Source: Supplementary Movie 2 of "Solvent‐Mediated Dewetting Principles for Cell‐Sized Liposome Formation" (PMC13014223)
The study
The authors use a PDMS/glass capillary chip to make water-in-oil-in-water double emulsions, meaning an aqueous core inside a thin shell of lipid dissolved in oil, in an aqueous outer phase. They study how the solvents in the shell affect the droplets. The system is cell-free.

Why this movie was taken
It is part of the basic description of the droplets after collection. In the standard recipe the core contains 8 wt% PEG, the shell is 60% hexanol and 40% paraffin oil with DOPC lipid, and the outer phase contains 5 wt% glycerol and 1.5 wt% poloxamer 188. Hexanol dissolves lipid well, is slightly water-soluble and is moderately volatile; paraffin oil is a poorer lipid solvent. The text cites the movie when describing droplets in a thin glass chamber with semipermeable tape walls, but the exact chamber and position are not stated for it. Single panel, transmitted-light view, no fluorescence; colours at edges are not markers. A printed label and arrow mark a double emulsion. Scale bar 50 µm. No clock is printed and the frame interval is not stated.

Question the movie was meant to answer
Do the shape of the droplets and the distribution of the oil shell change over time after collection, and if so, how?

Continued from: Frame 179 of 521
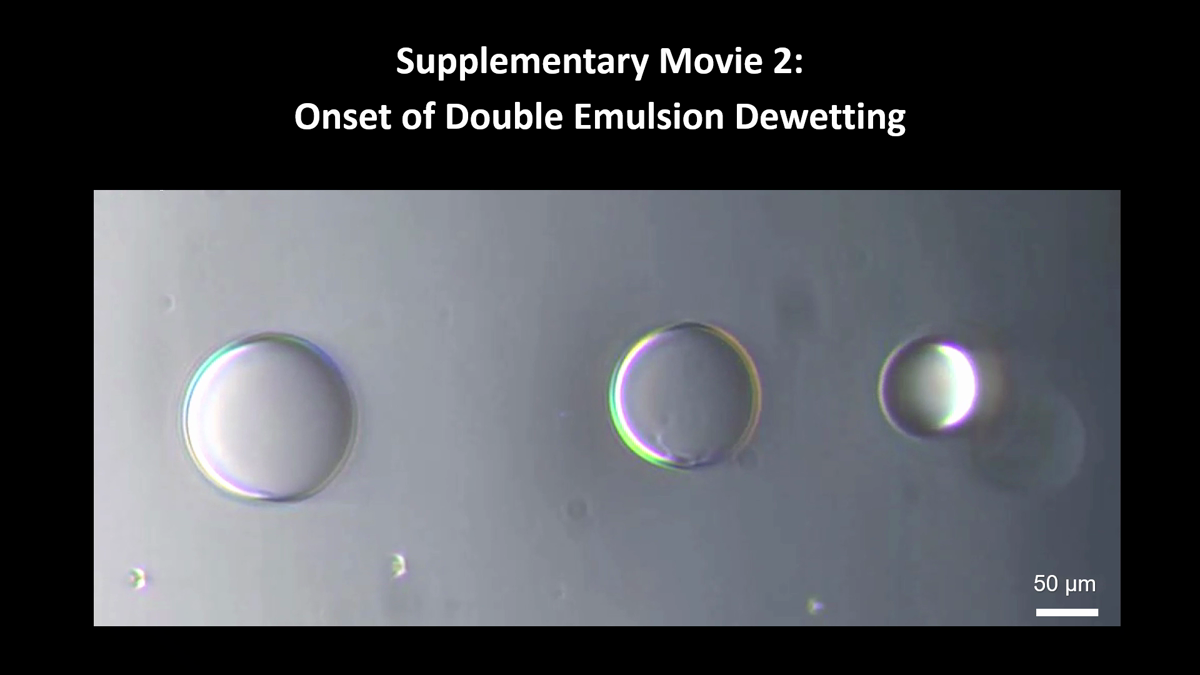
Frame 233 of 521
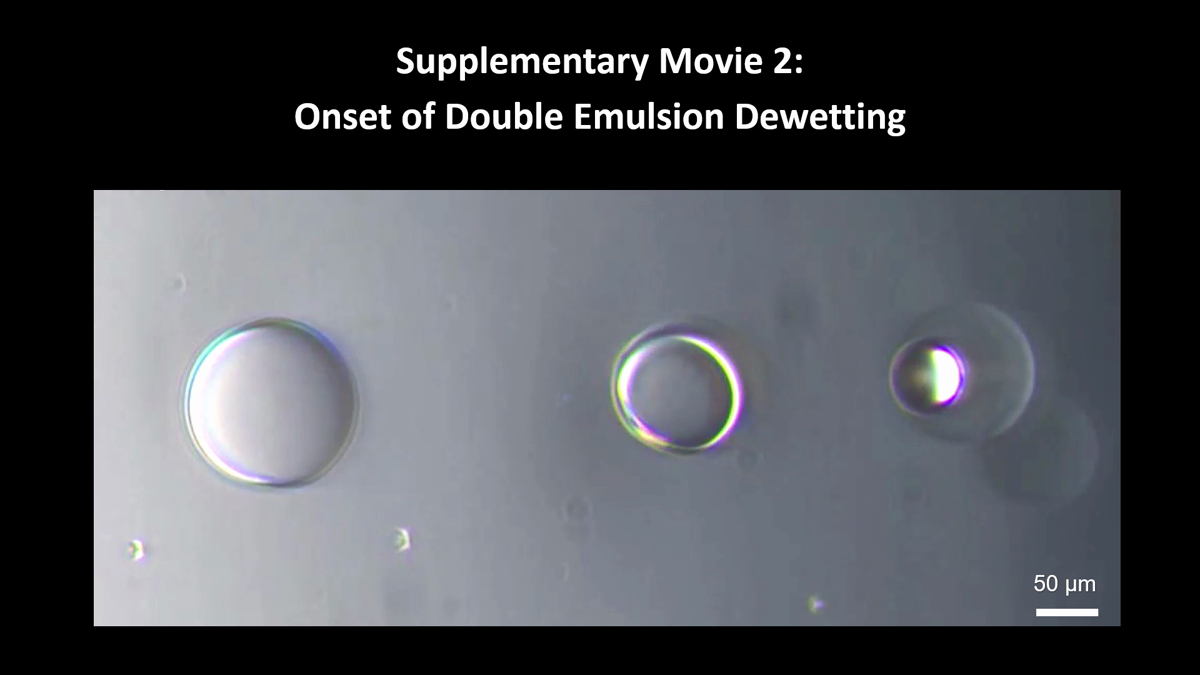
The labelled droplet has kept its aqueous core: a pale, round body about 110 µm across emerges beside the shrinking oil, first as a faint arc near frame 181 and then as a clear outline. The contracting bright body was therefore oil retreating over the core, whose PEG solution contrasts only weakly with the glycerol phase outside. The oil stops shrinking near 60 µm by about frame 198 and still overlaps the core's edge, so dewetting has stalled at partial separation. Adhering DOPC monolayers probably drive it, leaving a bilayer around the exposed core, though the membrane itself is unresolved.

The middle droplet repeats this sequence. Its lumps, probably oil, sweep to the far rim and mostly merge by about frame 224, while its bright ring starts to contract, probably as oil recedes; no exposed core is clear yet.

The older pale body resembles the exposed core, so it may be a previously dewetted liposome. The largest droplet remains unchanged, consistent with locally timed nucleation.

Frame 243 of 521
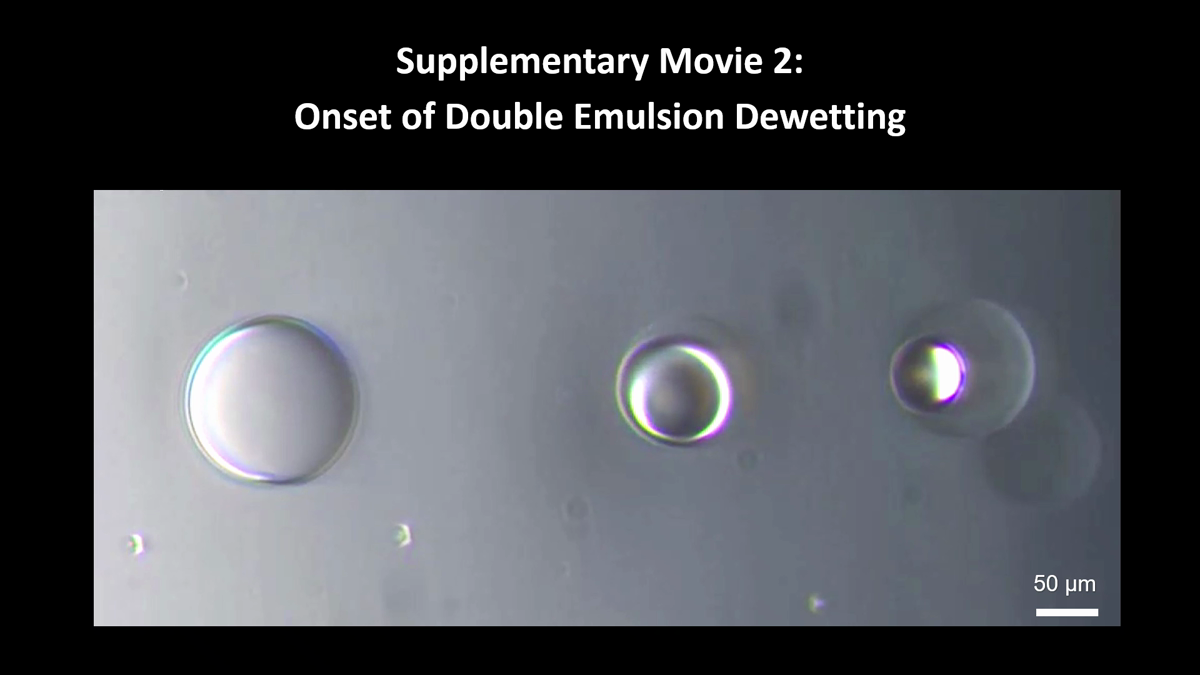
The middle droplet keeps dewetting: its oil draws together into a thicker, more compact body, as it did in the labelled droplet. The bright outline contracts from about 108 to 94 µm in ten frames, a pace similar to the labelled droplet's, and its inner boundary closes in faster. That is expected as a thin shell rounds up into a lens-like drop, which bends light more strongly. An irregular patch low on the rim, probably leftover oil, smooths away by about frame 238, recalling the notch that vanished earlier.

The oil retreats most from the upper side facing the labelled droplet, where a faint arc now shows just outside it. This is probably the core's edge emerging, with adhering DOPC monolayers lowering interfacial energy as the oil leaves, but the arc is too weak to show a complete core.

The labelled droplet's oil stays near 60 µm against its core, supporting stalled partial separation, while the largest droplet remains undewetted.

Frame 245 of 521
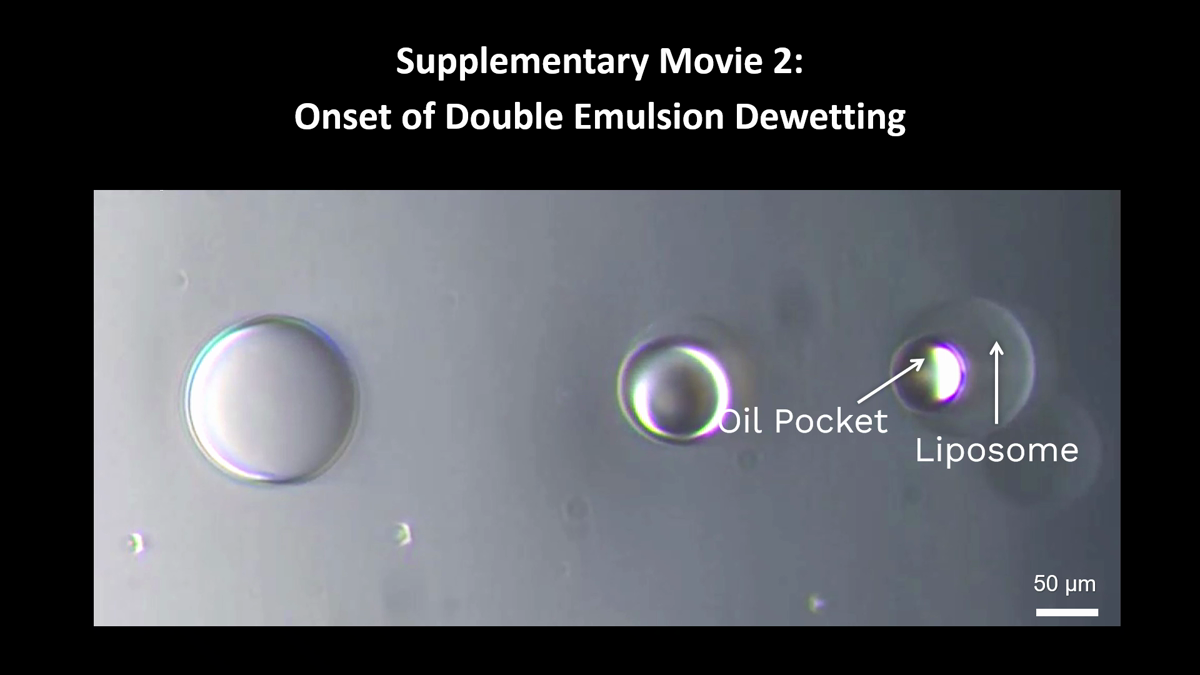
The first droplet to dewet holds its stalled state: its oil stays near 60 µm across and still overlaps the edge of the pale core, with no sign of pinching off. The authors' new labels name these two parts "oil pocket" and "liposome", which agrees with oil having withdrawn from an intact core. The labels do not show how much oil or solvent remains in the membrane, because transmitted light cannot resolve a bilayer. The pocket probably stays attached because the tensions of the bilayer, oil–core and oil–outer interfaces balance at a finite contact angle.

The middle droplet is still on its way there: its bright oil outline contracts by another few micrometres, to about 90 µm, roughly the pace seen before, while the faint arc outside it persists without becoming a complete core. The largest droplet remains undewetted.

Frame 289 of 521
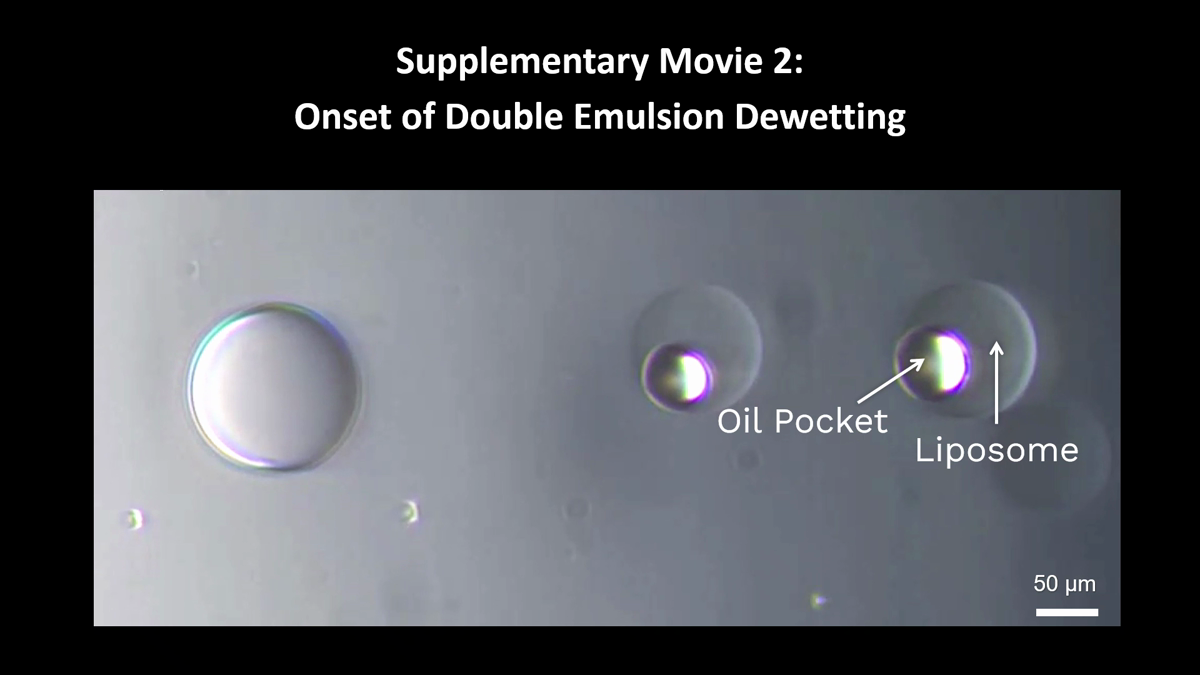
The middle droplet completes its visible dewetting and reaches the same arrangement as the labelled one: a compact oil pocket against an exposed, round aqueous core. Its oil contracts quickly from about 90 to 60 µm by roughly frame 260, then holds near 57 µm. The full core outline, about 103 µm across, emerges afterwards, confirming that the earlier faint arc was its edge. Since the pocket no longer changes while this outline sharpens, the late gain in clarity is probably refocusing, not continued oil removal.

The fast retreat and abrupt stop suggest that DOPC monolayer adhesion drives oil off the core until the interfacial tensions balance, so that two droplets independently settle at partial dewetting. Most of the pocket overlaps the core in projection, so it probably sits above or below it and its contact angle cannot be read. Neither pocket detaches. The largest droplet still keeps its shell, reinforcing that the start is locally timed.

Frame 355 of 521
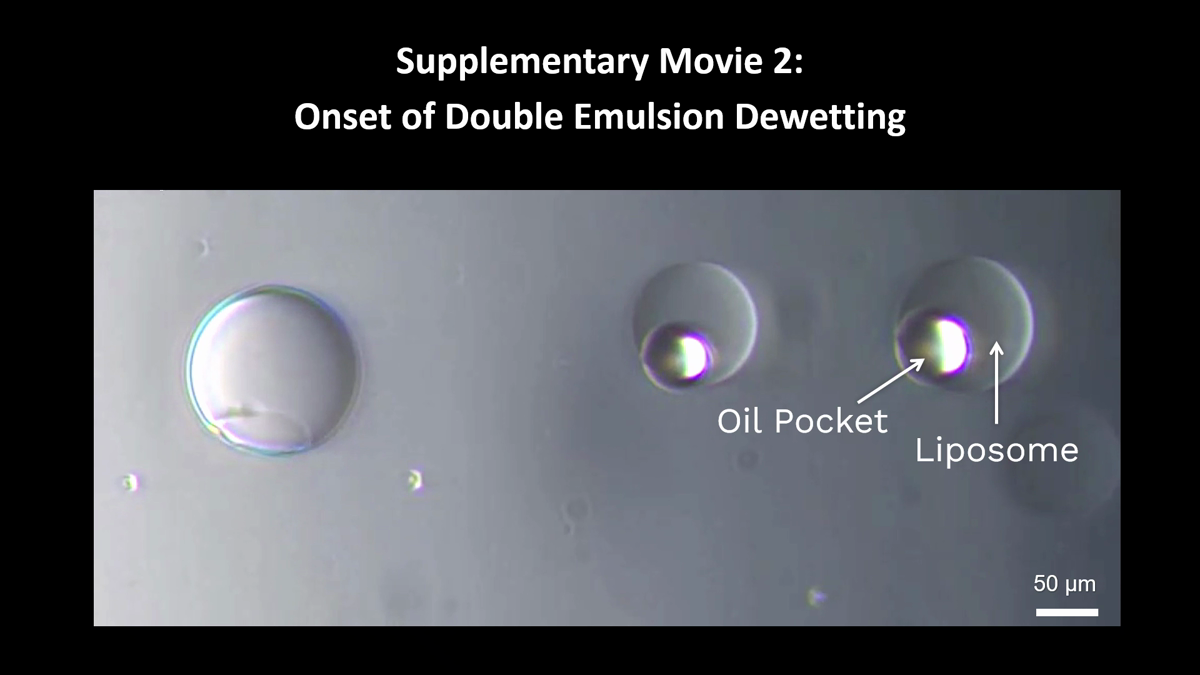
The largest droplet finally begins to dewet, so all three have now left the closed-shell state. It stays quiet until about frame 333, when a small patch opens at its lower rim. By frame 355 the patch is an oval roughly 75 µm wide, reaching about a quarter of the way across. Bright lumps on part of its inner edge are probably oil pushed ahead as DOPC monolayers adhere behind the front. The diameter holds near 135–140 µm, as in the other droplets' opening sweeps, so the oil still lies within the shell.

Its late start fits locally timed nucleation under shared hexanol loss, perhaps also delayed by its larger size or a thicker shell.

The two liposomes keep pockets near 57–60 µm; clearer core edges probably reflect refocusing. Each pocket roughly follows its core as they drift, supporting continued attachment. The older pale body does not share that drift, further supporting a separate object.

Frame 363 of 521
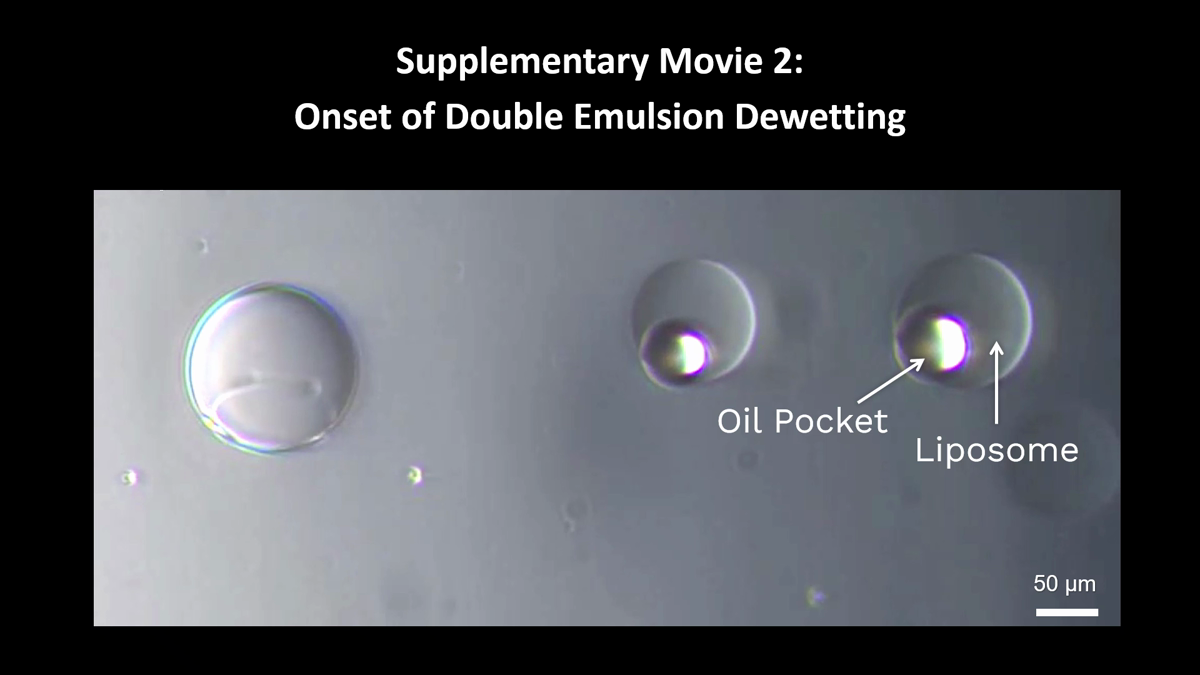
The largest droplet keeps dewetting: its smooth patch widens from about 75 to 90 µm, and the front climbs from about a quarter to roughly 40% of the way across. That is about 2 µm per frame, comparable to the labelled droplet's sweep despite the much later start. This supports slow, locally timed nucleation followed by quick spreading, with DOPC monolayer adhesion probably driving the front.

A bright lump flares at the patch's side near the rim around frames 358–360 and has gone by 362, probably oil merging into the shell ahead, while fresh small lumps appear along the leading edge. The rim beside the patch turns beaded, consistent with leftover oil. The diameter holds near 136 µm, so no pocket has formed.

The two liposomes and their pockets do not change. Loose specks near the largest droplet drift in the same direction, so the shared drift I cited earlier is only weak evidence for pocket attachment.

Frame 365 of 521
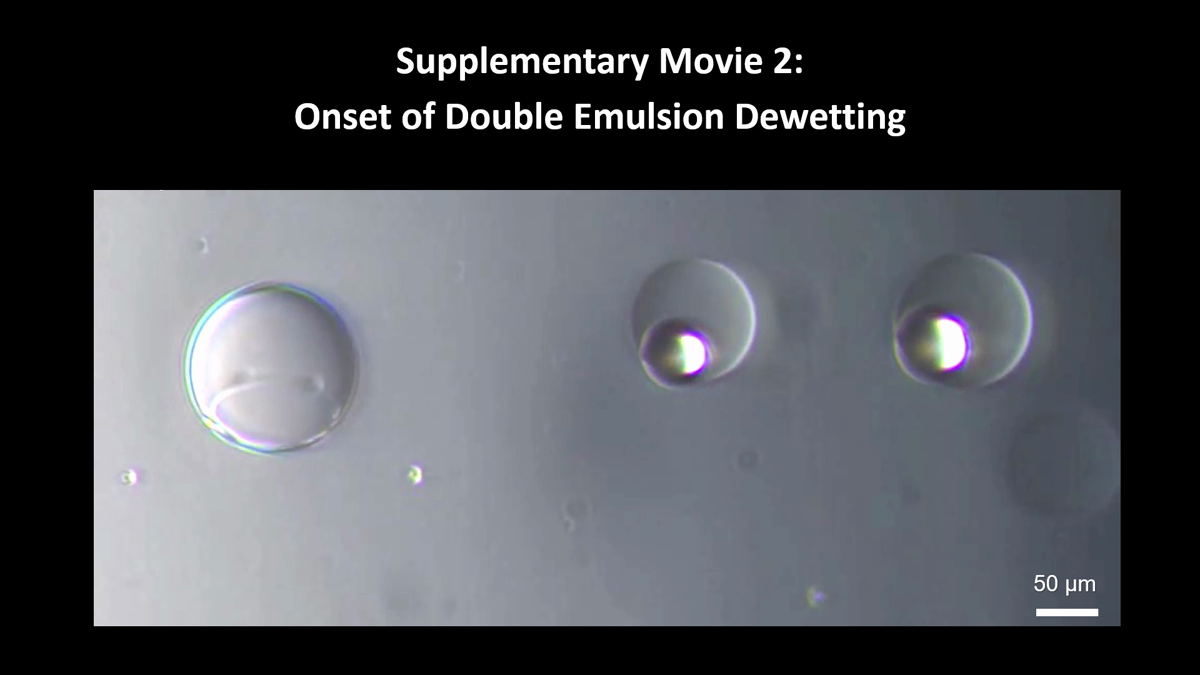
The largest droplet is still in its opening sweep: the front creeps at most a few micrometres further into the shell, consistent with the roughly 2 µm per frame seen before. Its leading edge keeps small, separate lumps, including a clearer one near the middle, as expected if adhering DOPC monolayers push oil ahead unevenly. The diameter holds, so the oil has not yet drawn together into a pocket.

The two liposomes do not visibly change. With the authors' labels gone, the first one's core outline, about 110 µm across, and its pocket, near 60 µm, are easier to trace; they remain joined, supporting a stable partially dewetted state over this interval.

The older pale body below it is also less obstructed: a faint disc roughly 95 µm across with no bright oil pocket. It could be a liposome that lost its oil, but a pocket or shell could be hidden by defocus, so its history stays uncertain.

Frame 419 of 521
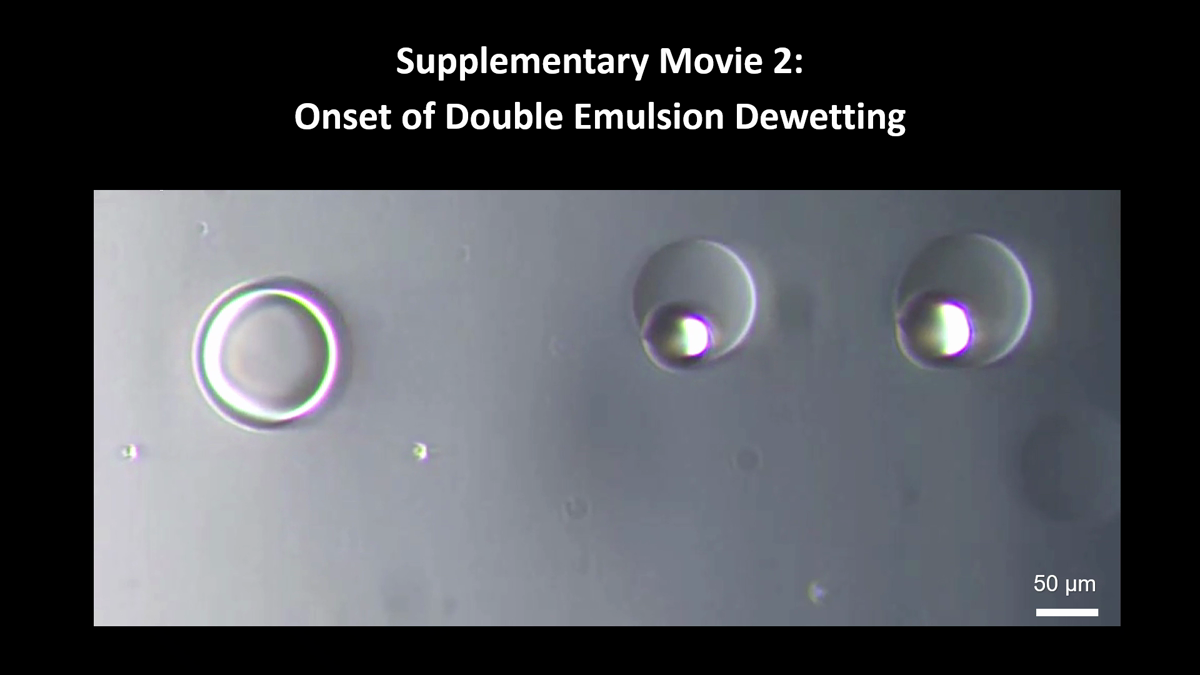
The largest droplet finishes its opening sweep and starts gathering its oil, so all three droplets follow the same sequence. Its front crosses most of the remaining width by about frame 383, at roughly 2–3 µm per frame. The bright lumps, probably oil swept ahead as DOPC monolayers adhere, slide to the far rim, including one large blob along its side. They have mostly merged by about frame 401, leaving a smoother rim.

Only then does the outline contract clearly, from about 133 to 117 µm by frame 419, while the bright ring thickens inward. As in the other two droplets, this probably shows oil rounding into a lens above or below the core, not core loss. It retreats most on the side facing the liposomes, leaving a dark band outside that may be the emerging core edge; no complete core is visible.

The two liposomes keep their pockets, so partial dewetting remains stable here.

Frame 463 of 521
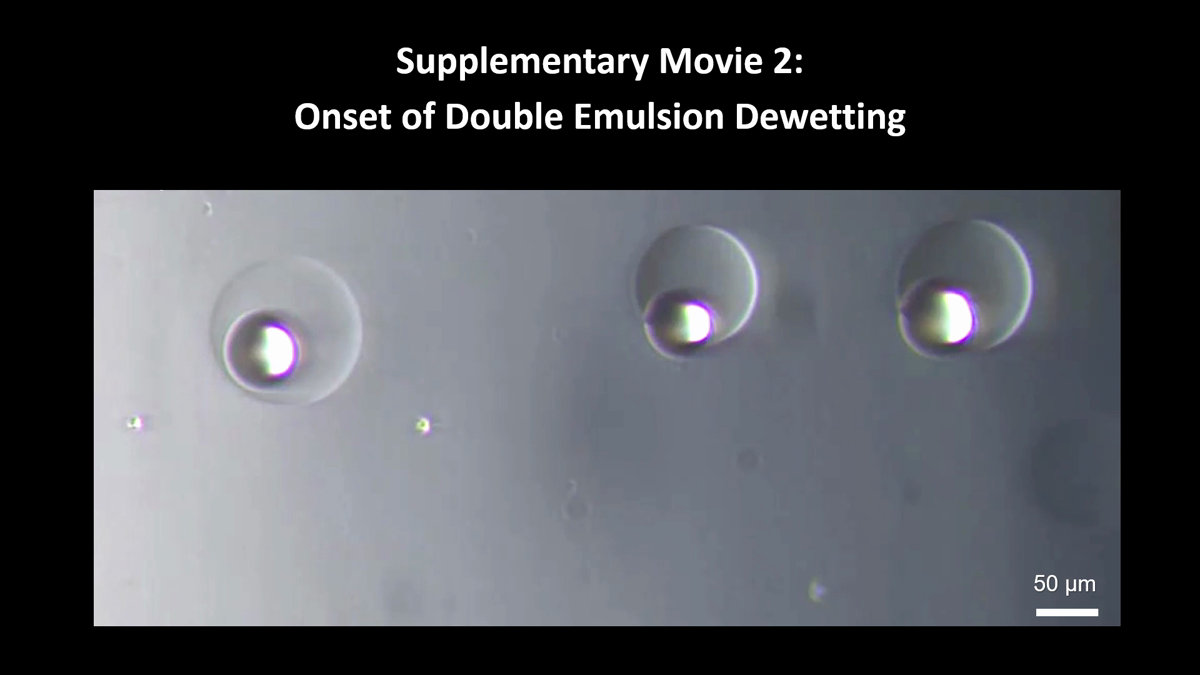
The largest droplet completes its visible dewetting, so all three now end as a round, exposed core joined to a compact oil pocket. Its oil retreats at roughly 1.5–2 µm per frame, from about 117 to 65 µm by frame 448, then stops near 60 µm. The core edge first shows on the side facing the liposomes and becomes a complete outline about 122 µm across, confirming that the core survived. The abrupt stop again suggests that DOPC monolayer adhesion pulls oil off the core until the interfacial tensions balance.

This pocket settles toward the lower rim, near where the front began, although the front swept the other way. All three pockets now sit on similar sides of their cores, so buoyancy, chamber tilt or flow probably orients them.

Core and pocket together seem smaller than the original droplet, consistent with hexanol loss, but blurred outlines make this tentative. The other two pockets neither detach nor visibly change.

